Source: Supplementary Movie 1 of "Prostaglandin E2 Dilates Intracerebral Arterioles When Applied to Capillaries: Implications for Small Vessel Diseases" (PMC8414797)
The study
The authors dissect arterioles from mouse brain with their capillary branches still attached, keep them alive ex vivo, and test how prostaglandin E2 (PGE2) put on different parts of this tree affects arteriole diameter.

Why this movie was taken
It shows one capillary stimulation with 1 µM PGE2, ejected from a glass micropipette (usually for about 20 s). The mouse is probably wild-type C57BL/6J (not stated for this movie). The arteriole is cannulated, pressurised to 40 mmHg and superfused at about 36 °C; capillary ends are sealed under a glass micropipette. Left: unstained transmitted-light view of the arteriole and attached capillaries. Cyan boxes are diameter-recording zones: 1 where the capillary tree branches off, 2 upstream; coloured lines in them belong to edge detection. Right: arteriole luminal diameter (µm) against time, drawn as the movie runs; blue shading marks PGE2 application. Which zone is plotted, or whether it is their average, is not stated. Clock in seconds, 0.0 to 43.8 s; about 0.1 s per frame. Scale bar 10 µm.

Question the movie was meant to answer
Does the arteriole's diameter change when PGE2 is applied only to the capillaries, and if so, how and when?

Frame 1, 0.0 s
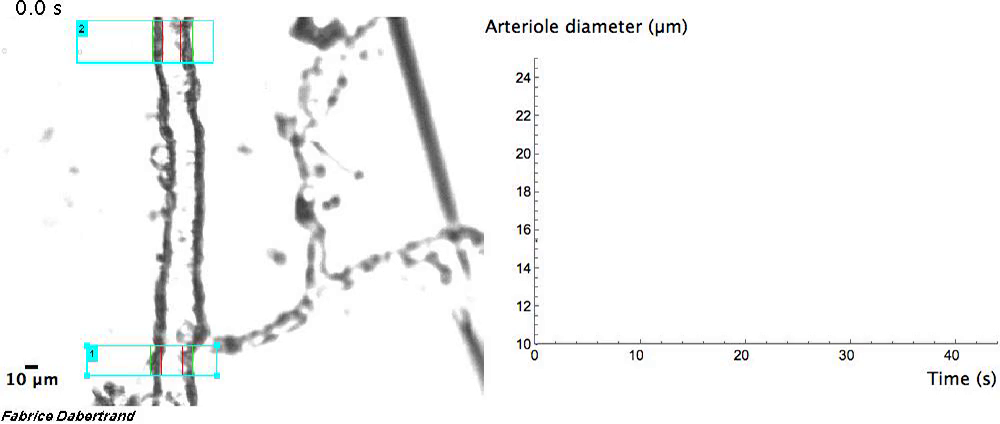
A mouse brain arteriole runs lengthwise here with its capillary branches still attached, leaving from the recording site in zone 1. Its two thick, dark edges in transmitted light are the wall, where smooth muscle wraps around an endothelial lining. The capillaries fork beyond the branch point, and the bumps along them are probably endothelial or pericyte cell bodies.

At 40 mmHg, smooth muscle in such arterioles normally depolarises, admits calcium and contracts, producing myogenic tone that leaves room to dilate or constrict further. The first capillary branches usually carry contractile pericytes, while farther ones have only sparse, thin-strand pericytes (PMC9225307). Capillaries can still influence the arteriole: in the same kind of preparation, raised potassium on capillary ends opens Kir channels and dilates the arteriole upstream, and this fails once the capillary connection is cut (PMC7935492). PGE2 could act in either direction, since EP2/EP4 receptors typically favour relaxation and EP1/EP3 constriction. Applying it only to capillaries tests whether they sense it and send a signal to the arteriole.

The system is at rest before stimulation: no PGE2 shading is drawn, and the trace has only a first point near 15.4 µm. The lumen is open and probably held narrow by tone, though one frame without a fully relaxed diameter cannot prove that. The dark rod crossing the distal capillaries is probably the pipette sealing their ends.

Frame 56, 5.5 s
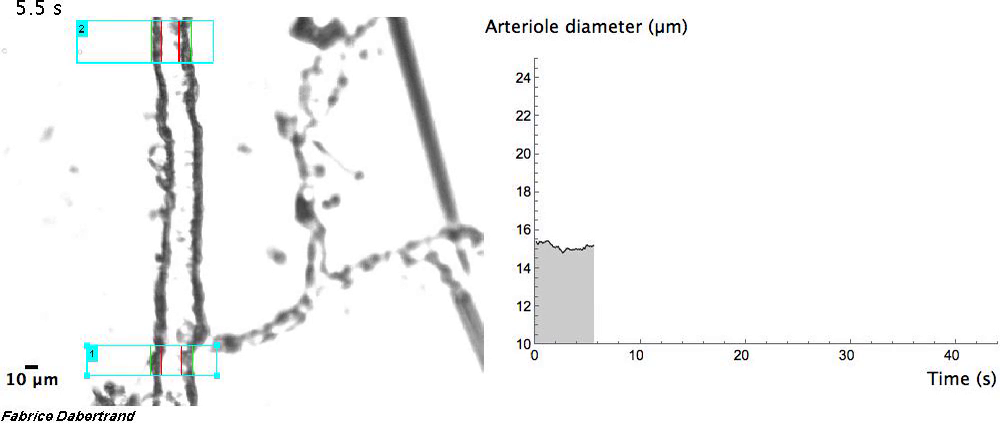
The arteriole holds a steady resting tone while the stimulus is put in place. Its diameter drifts from about 15.4 µm to 14.8 µm near 2.7 s, then recovers to about 15.2 µm. A swing of this size is probably ordinary fluctuation in smooth muscle contraction or edge-tracking noise. No blue shading has appeared, and the grey is only the fill beneath the trace, so this is the baseline against which PGE2 should be judged.

At the far end of the tree, a hollow second micropipette, probably the one loaded with PGE2, comes into focus and reaches a capillary end by about 3.7 s. That capillary end then appears to extend to its tip, perhaps pulled or brought into focus. Touch could itself raise endothelial calcium, but the small dip in diameter came before apparent contact and no clear response has followed it. Slow leakage from the tip cannot be excluded, but it has no evident effect so far.

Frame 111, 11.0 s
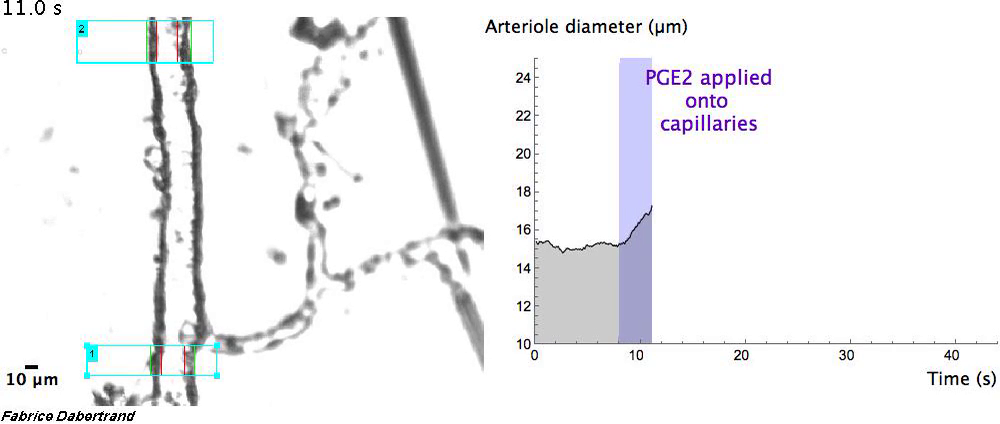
The arteriole begins to dilate almost as soon as PGE2 reaches the capillaries. Diameter holds near 15.2 µm until ejection starts at about 8 s, then turns upward within roughly a second and climbs to about 17.2 µm by 11.0 s, well beyond the baseline wobble. The lumen starts to widen at nearly the same moment along the whole visible arteriole, and by 11 s it is over 20% wider upstream, so smooth muscle is relaxing well beyond the branch.

This speed fits a signal conducted through coupled endothelium, probably hyperpolarisation that closes calcium channels in the muscle. Diffusion from the pipette, nearly 200 µm away, should take longer, but the frames cannot exclude PGE2 carried by the jet or a mechanical effect of ejection.

The first capillary segment opens at the same time. From about 8.6 s it changes from beaded to a tube with two distinct walls, grows by roughly 2–3 µm in outer width along its middle, and bows sideways by several micrometres. Its mural cells are probably relaxing under pressure. Nearby debris and the sealing pipette stay still and equally sharp, so a shift of the whole view or of focus is unlikely. The capillaries nearest the PGE2 pipette hardly move at first, so the jet is not simply pushing the tree, and with sealed ends little steady inflow could inflate it.

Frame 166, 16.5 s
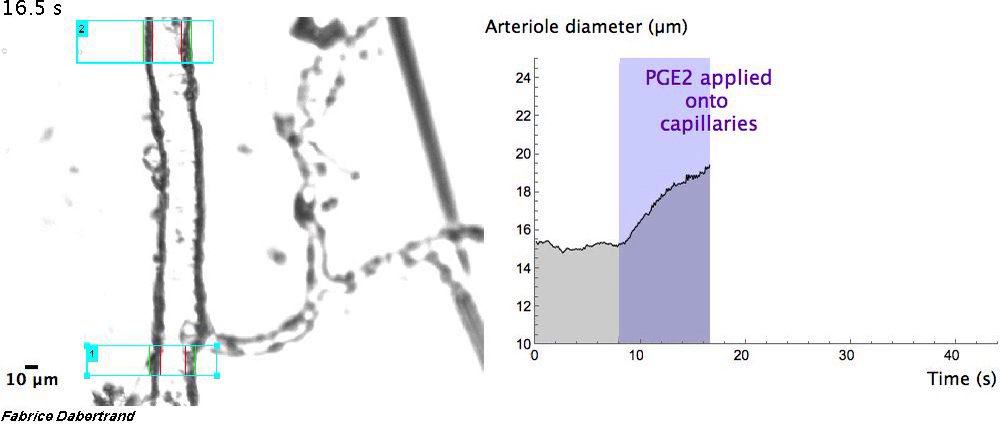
The arteriole keeps dilating while PGE2 is still reaching the capillaries, but more slowly. Plotted diameter rises from about 17.2 to 18.5 µm by 13.8 s, then to about 19.3 µm by 16.5 s, roughly 27% above baseline, and it has not levelled off. The small steps near 15 s are probably edge-tracking flicker.

A dilation this large at a set 40 mmHg supports the earlier inference that the vessel had resting tone. The slowing probably means that muscle calcium has already fallen and the contractile apparatus is relaxing toward a new balance with pressure.

The response is clearly larger upstream. The arteriole is about half again as wide near zone 2 by 16.5 s, against some 15–30% around the branch; the plotted values match zone 1, so the trace understates the upstream response. PGE2 spreading from the capillaries would be expected to favour the branch point, so this fits a signal that reaches upstream muscle without fading. It need not mean the signal grows on the way: the upstream lumen started narrower, so its muscle probably held more tone to lose. The first capillary segment stays open.

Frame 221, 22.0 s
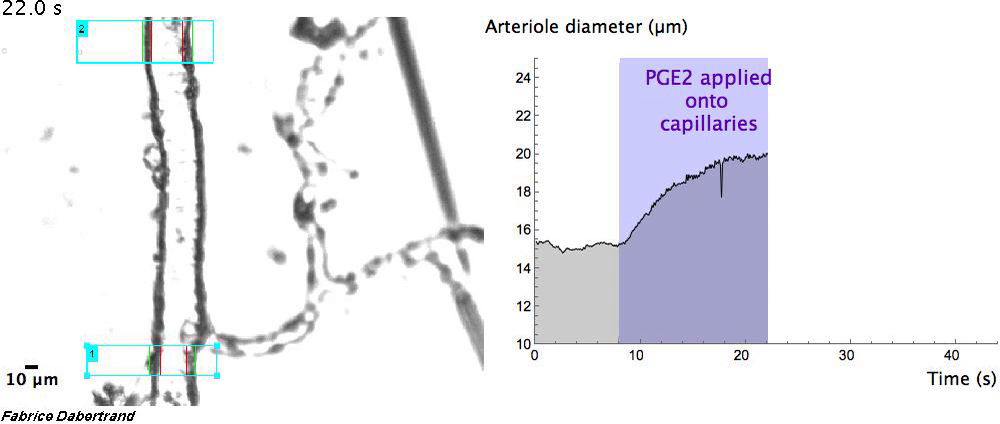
The arteriole is settling onto a dilated plateau while PGE2 is still being applied to the capillaries. Plotted diameter creeps from about 19.3 to 19.8 µm by 19 s, then stays between roughly 19.6 and 20 µm to 22.0 s, about 30% above baseline at the branch. Upstream the lumen levels off too, about 45–70% above its start. Half of the branch dilation was complete about 3 s after ejection began, while the upstream part took about 4 s.

The smooth muscle has probably reached a new balance, with less active force opposing 40 mmHg. The arteriole now has almost the same bore along its visible length, because the stretches that began narrowest have widened most. That favours muscle with little tone left to lose, although a steady relaxing signal is also possible and only a calcium-free maximum diameter would decide. The absence of any decline after 14 s gives no sign of rapid receptor desensitisation or of a brief mechanical response to the start of ejection, though a continuing jet effect remains possible.

The isolated dip to about 17.7 µm near 17.7 s is an edge-detection error, because the walls themselves do not move then. The first capillary segment remains open.

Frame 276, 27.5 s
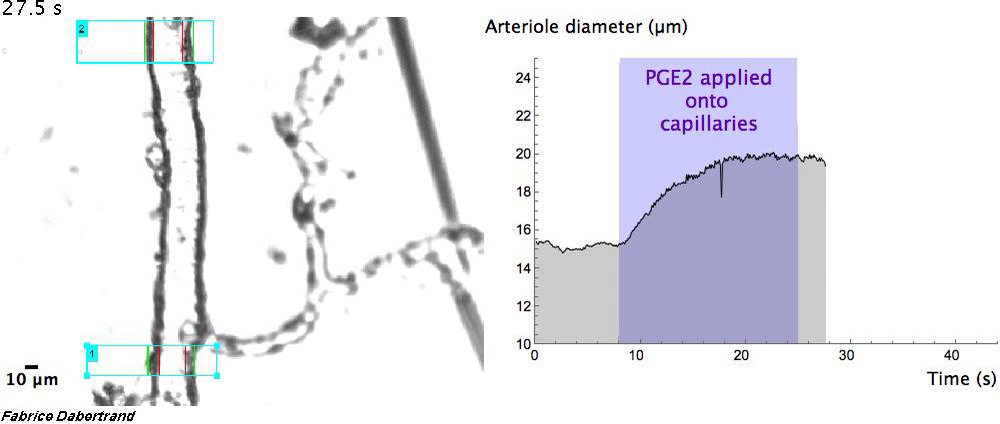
The arteriole stays dilated after PGE2 ejection stops, so its smooth muscle remains relaxed beyond the stimulus itself. The application ends at about 25 s, after roughly 17 s, yet diameter holds between about 19.6 and 20 µm for another 2 s. Only in the last half second does it slip to about 19.4 µm, too little beyond the flicker to call recovery yet.

The response started within about a second of ejection but outlasts it by more than 2 s. PGE2 probably lingers around the capillaries until superfusion clears it, and receptor signalling and any endothelial hyperpolarisation then take time to fade. The muscle must also readmit calcium and rebuild force against 40 mmHg.

This persistence weakens the idea that jet pressure was directly holding the vessel open, although a mechanically triggered cell signal could also outlast the jet. The first capillary segment remains open, with no visible narrowing after ejection ends.

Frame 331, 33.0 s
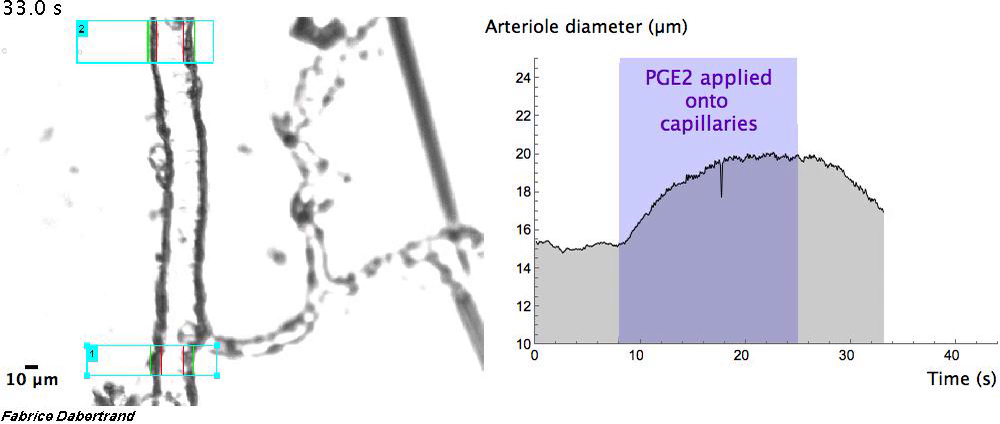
The arteriole is now constricting again as its smooth muscle rebuilds tone. The slip at 27.5 s proves to be the start of recovery: plotted diameter falls slowly to about 19 µm by 29.3 s, then faster, at roughly 0.5 µm per second, to about 17 µm by 33.0 s. About 60% of the branch dilation is gone. Upstream muscle lags: the lumen near zone 2 is narrowing too, but has lost only about a quarter of its dilation.

Narrowing at a held 40 mmHg takes active force, so the muscle has probably depolarised, readmitted calcium and resumed myosin cycling. The dilation was therefore a reversible loss of tone, not wall damage. The lag is not what lingering PGE2 near the branch would predict. It may mean that the stretch that lost most tone takes longer to rebuild it.

Half the branch dilation was lost about 7 s after ejection ended, compared with 3 s to gain half at onset. The slow start probably reflects PGE2 washing off the capillaries and receptor signalling fading, although if dilation was near maximal, the signal could have weakened for some time before diameter changed. The first capillary segment is beginning to narrow where it leaves the arteriole, so mural cells there are probably regaining tone, while its middle still shows two separate walls.

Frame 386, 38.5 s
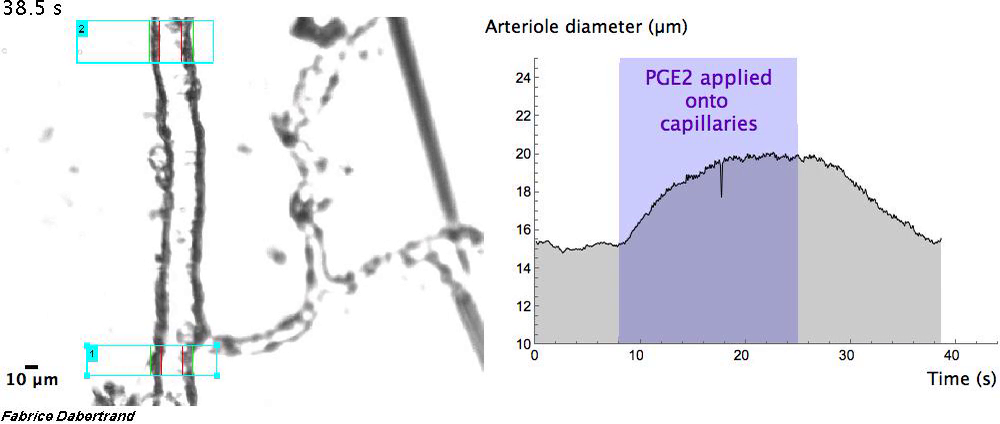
The arteriole has regained its resting tone at the branch but not yet upstream. Plotted diameter falls from about 17 µm to 15.3 µm by 38 s, against a baseline near 15.2 µm, and the rate eases to roughly 0.35 µm per second, probably because muscle force there is approaching its original balance with 40 mmHg. The trace shows no clear undershoot, and its final rise of about 0.2 µm is within flicker. Near zone 2 the lumen passes half recovery only at about 36–37 s and is still some 20–25% wider than at rest.

Recovery at the branch takes about 13 s from the end of ejection. It happens with the pipette still at the capillaries, so neither its contact nor slow leakage is enough to hold the vessel dilated; the response follows the ejection itself. A vehicle ejection would still be needed to separate PGE2 from the jet.

The first capillary segment has narrowed back at its base to about its resting outer width, and it is drifting back from its bowed position, so this part rises and falls with the arteriole. Its middle keeps two distinct walls, which could mean slower recovery of mural cells there or a lasting change in how the segment lies.

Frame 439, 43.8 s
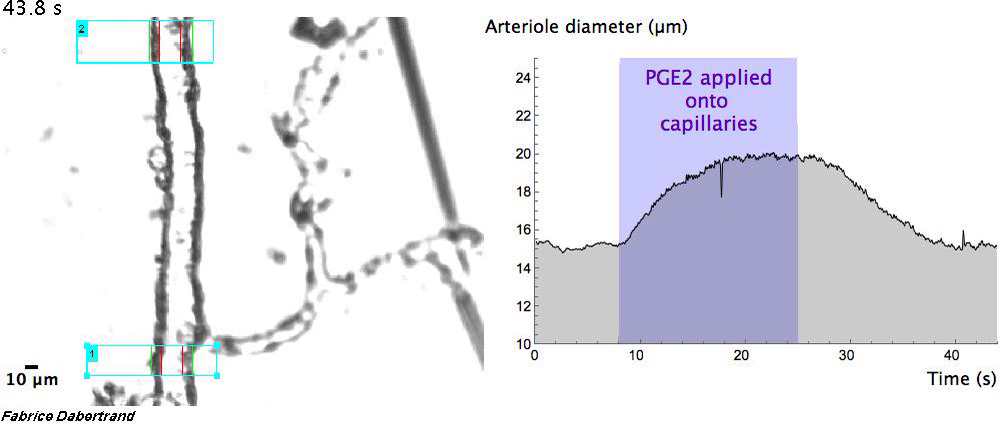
The arteriole is back at its resting tone and holding there at the branch, while the upstream stretch is still finishing its recovery. Plotted diameter eases to about 15 µm by 40 s, then stays between roughly 15 and 15.4 µm to the end, within the baseline range and with no sustained undershoot. Near zone 2 the lumen has narrowed slowly to about 12–15% above its start, so some upstream muscle tone is still missing. The brief jump to 16 µm near 40.8 s is an edge-detection error, since the walls do not move with it.

In this trial, PGE2 directed at the capillaries dilated the arteriole by about 30% at the branch and by about half or more upstream, starting within about a second. The branch recovered fully within about 15 s of ejection, while the upstream recovered by roughly three quarters to four fifths in the time shown. The likeliest explanation is that capillary cells sense PGE2 and pass a relaxing signal upstream, but one run without a vehicle control or blocker cannot identify the receptor, the channel, or rule out PGE2 reaching the arteriole. The first capillary segment stays narrowed at its base, matching the arteriole, while its middle remains wider than at rest.

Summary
The mouse brain arteriole holds 40 mmHg with smooth muscle that keeps some resting tone, and its capillaries appear able to adjust that tone from a distance. Diameter stayed near 15.2 µm until PGE2 ejection onto the capillaries began at about 8 s. The muscle started to relax within about a second; diameter reached 17.2 µm at 11 s and 19.3 µm at 16.5 s, then levelled near 19.6–20 µm, about 30% above baseline. These plotted values match zone 1, at the branch; upstream, the lumen widened by about 45–70%. Ejection ended at about 25 s, but dilation held for some 2 s more. Tone then returned at the branch, with diameter near 17 µm at 33 s, about 15.3 µm by 38 s, and steady to 43.8 s. The upstream stretch recovered about 4 s later and was still some 12–15% wide at the end.

The likeliest mechanism is that capillary cells sense PGE2 and send hyperpolarisation through coupled endothelium, lowering calcium in the arteriolar muscle. The movie shows the diameter change, not the voltage, calcium or receptors.

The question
Yes: the arteriole dilates when PGE2 is directed at its capillaries, and the dilation reverses. The steady baseline (0–8 s), prompt rise (11.0 s), plateau (22.0 s), fall (33.0 s) and return at the branch (43.8 s) answer whether and when clearly, for this one trial. Upstream widening shows that muscle relaxed well beyond the branch.

The movie only partly answers how. Near-simultaneous onset along the arteriole and strong upstream dilation favour a conducted signal. PGE2 leaking onto the arteriole is a weaker explanation, since PGE2 applied to whole cortical slices at 1–10 µM constricts arterioles (PMC12017770). A mechanical effect of the jet remains possible here, although plain bath solution ejected onto capillaries of the same kind of preparation left arterioles unchanged (PMC7935492). In the study's companion movie, ejection onto capillaries of a small-vessel-disease arteriole widened zone 2 by only about an eighth before HB-EGF and by about half after it, so the response depends on the vessel's state, though its resting diameter also differed. A vehicle ejection, a tracer dye, PGE2 put directly on the arteriole, and receptor or channel blockers would be needed.

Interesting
1. The first capillary segment opens with the arteriole from about 8.6 s and bows sideways. Its base narrows back by about 37 s, but its middle stays roughly 3 µm wider. Contractile pericytes, usual on first branches (PMC9225307), may relax and regain tone at different rates. Steady debris and pipette make a focus shift unlikely; rotation of the segment could still contribute. Confidence is moderate at the base, low in the middle. Test with labelled pericytes, calcium imaging and z-stacks.

2. Dilation is larger upstream than at the branch, and the plateau lumen is nearly uniform. Upstream muscle may simply have held more tone, or conduction may be regenerative, perhaps through Kir2.1. Confidence is high for the pattern, low for the channel. PGE2 can also act through Gq-coupled EP1 receptors on capillary endothelium, depleting PIP2 and opening TRPV4 (PMC6117155), so Kir2.1 is not the only candidate. Plot the zones separately, measure calcium-free diameters, and use barium, EP antagonists or endothelial Kir2.1 knockout.

3. Branch dilation reaches half in about 3 s but takes about 7 s after ejection to lose half, and upstream takes about 11–12 s. PGE2 or its signalling may linger, or near-maximal dilation may hide early fading. The asymmetry is clear, its cause uncertain. Vary dose and pulse length, and track washout with dye.

